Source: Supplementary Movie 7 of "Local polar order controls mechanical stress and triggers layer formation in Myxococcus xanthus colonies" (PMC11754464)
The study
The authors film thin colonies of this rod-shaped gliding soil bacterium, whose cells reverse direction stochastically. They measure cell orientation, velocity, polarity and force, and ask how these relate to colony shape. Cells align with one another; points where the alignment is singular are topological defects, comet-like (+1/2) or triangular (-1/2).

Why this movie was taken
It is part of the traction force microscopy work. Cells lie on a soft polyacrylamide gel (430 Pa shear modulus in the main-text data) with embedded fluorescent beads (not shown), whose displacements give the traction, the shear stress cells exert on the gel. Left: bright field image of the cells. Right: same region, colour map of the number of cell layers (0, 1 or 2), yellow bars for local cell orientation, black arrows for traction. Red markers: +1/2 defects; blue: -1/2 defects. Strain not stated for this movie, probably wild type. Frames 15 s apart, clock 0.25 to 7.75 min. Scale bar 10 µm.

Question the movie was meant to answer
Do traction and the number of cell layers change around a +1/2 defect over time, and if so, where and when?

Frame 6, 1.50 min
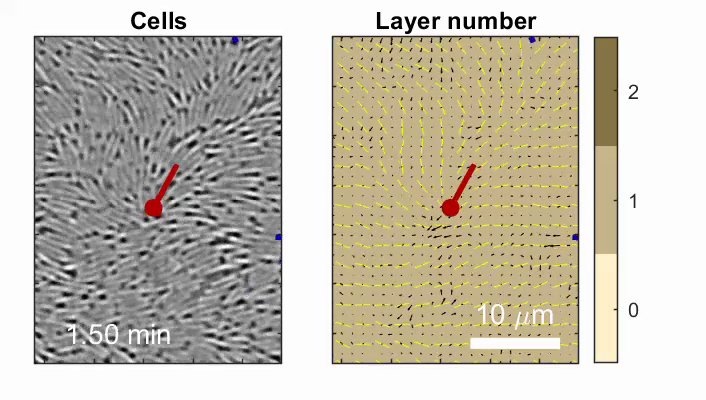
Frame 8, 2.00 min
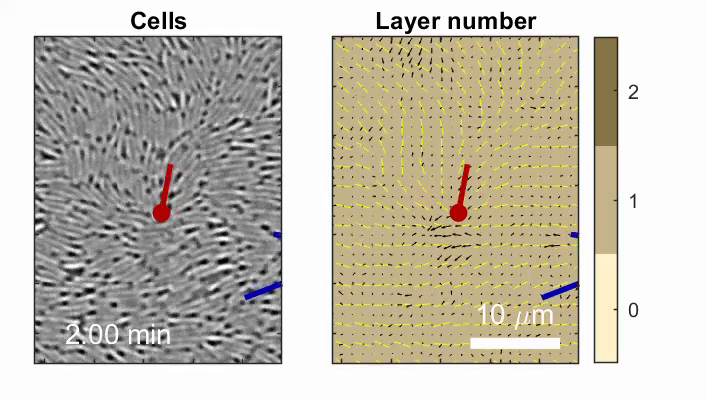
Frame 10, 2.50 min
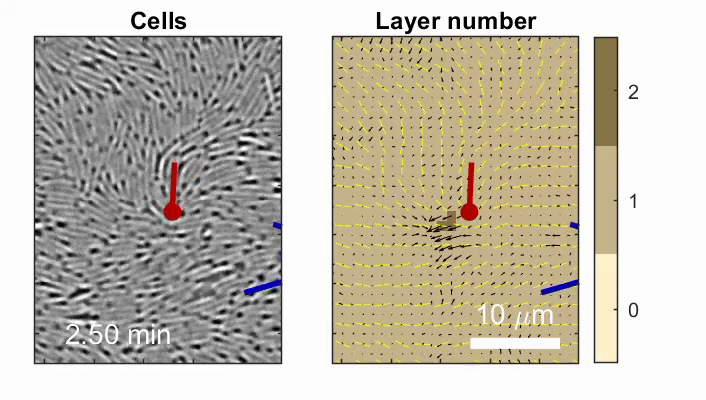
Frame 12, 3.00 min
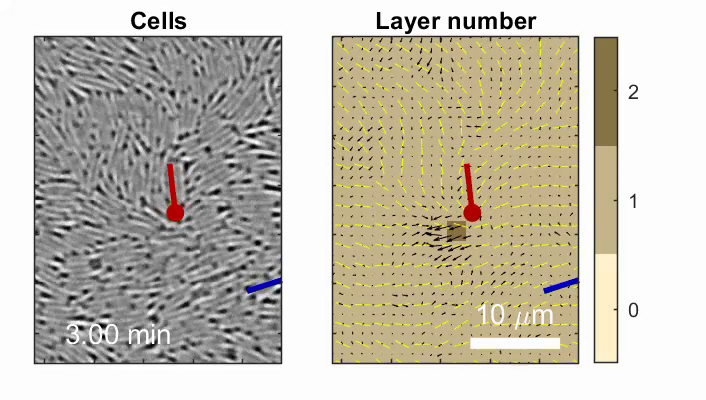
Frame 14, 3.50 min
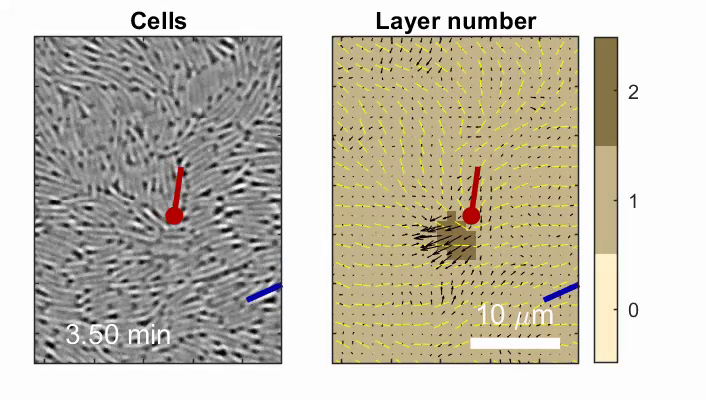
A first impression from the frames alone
The dominant traction runs across the comet axis and keeps one sign for over six minutes. In the frames, a traction cluster appears just ahead of the core at 1.25 min and then points mainly toward the left flank until 7.75 min, through tail swings, stack growth and two collapses. An ideal +1/2 defect has mirror symmetry about its tail axis, so its average active force should lie along that axis. A lasting sideways force means the symmetry is broken here. Because cells reverse, one sign held for minutes suggests (inference) that the crosswise head rods share a polarity bias, or that the surrounding sheet imposes a shear. The background predicts neither. A single defect cannot separate chance from a rule.

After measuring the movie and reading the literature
Sideways push under a bacterial double-layer patch
In one film of one comet-shaped swirl of soil bacteria, the displayed push on the gel stays tilted to one side in 27 of 27 frames, but it comes from a small double-layer patch rather than the whole comet head, and the same event is already pictured in the paper's Figure 3e.

What could not be tested comes first. The movie has no polarity marker, no bead images and one defect, and my flow measurement could not resolve a net cell drift. The cause of the sideways force is therefore open.

What is seen: within 6 um of the core the transverse traction has one sign in 27 of 27 frames, 1.25 to 7.75 min. This holds for three disc sizes and two arrow thresholds, and in 25 of 27 frames at the strictest threshold. Elsewhere in the panel 2 of 57 overlapping discs also keep one sign throughout, but at most at a third of the strength. Uniform drift is excluded.

Three measurements went against the first reading. The force is oblique: its headward part is one-signed too, and the transverse part is larger in only 19 of 27 frames. It belongs to the double-layer patch: strength follows patch area (r = 0.92), and once 4 um around the patch is left out the sign splits 17 to 9 with almost no mean. Around the patch, arrows mostly point inward, so some pressure or indentation component is likely. Frames 5 to 9, before or just as the patch shows, rest on short arrows.

The sign also needs care. The authors subtract each pixel's monolayer mean and keep the jump at layer formation; if that applies here, arrows are departures from a baseline. In Movie 1, 2 of 5 long defect tracks keep one transverse sign in raw traction and 0 of 5 after the mean is removed; transverse exceeds axial in only 31-37% of defect-frames.

About 76% of traction power in the patch lies along the rods. An uneven polarity of crosswise rods under a forming stack fits this best, at about 55%; dragging by the sheet, the baseline and an uneven dent remain. The 28% across-rod part cannot be active gliding in a pilus-less strain.

The paper has most of it. Figure 3e is this event, matching frames 5, 9, 13, 17 and 21, left-pointing arrows included. Figures 1d and S2 show transverse fluctuations peaking ahead of the core, and the text says traction relaxes over minutes. What the text does not give is the signed transverse force over time. The mirror-symmetry argument applies to the ensemble mean, not to one defect.

Verdict: one event, a real but patch-bound sideways traction, a case of a known polarity-linked fluctuation. It supports no rule for +1/2 defects.

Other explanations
1. Imposed shear by the surrounding sheet, about 15%. For: across-rod part. Against: no sideways bias outside the patch (17 v 9 frames). Flow unresolved, so not excluded.
2. Baseline subtraction sets or exaggerates the sign, about 15% as main cause. For: SI VII.B; in Movie 1 the two fully one-signed raw tracks lose that once the mean is removed. Against: weak in frames 2-4, then rises and falls within the movie; a constant cannot do that.
3. Uneven indentation or defocus under the patch giving false in-plane displacement, about 15%. For: tie to patch, inward ring, beads dim under double layers. Against: a symmetric dent gives no net sideways vector. Untested without bead images.
4. Uniform drift: excluded.
5. Fixed handedness rule: untestable with 1 defect; the Movie 1 pooled transverse mean goes from +23 to -7 units on mean removal.

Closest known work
PMC11754464 (source; the only paper opened). Same: this event plotted in Fig. 3e for 4 of the 6.5 min; transverse velocity and polarity fluctuations largest at the head; polarity-dominated traction; persistence of minutes. Left as new: only the count of a one-signed transverse sum in this one event, and that the bias is confined to the patch.
Seen as abstracts only: PMC9894751 (actin half-integer defects steer microtubules into polar patterns; no traction), PMC9929493 (activity gradients turn +1/2 defects; theory), PMC10112887 (cell extrusion model with defects; not bacteria). Searches in checks found nothing closer; coverage is open-access titles and abstracts.

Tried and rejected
Claim that the force belongs to the comet head: rejected, the sign splits 17 v 9 once the patch is excluded. Claim that it is purely crosswise: rejected, transverse larger in 19/27. Cell flow by ensemble cross-correlation: unresolved, control windows as large, not counted as a null. Director from yellow bars: 1-3 bars found, replaced by structure tensor. Movie 1 defect numbers of a check discarded for a wrong panel offset; rerun in a check. First series script failed on the frame without a marker, redone. Apparent rightward arrows at the cluster's left edge may be overlapping heads; the inward-arrow share in a check can include some of these. Patch area has a false background of 73-89 px in frames 1-4.

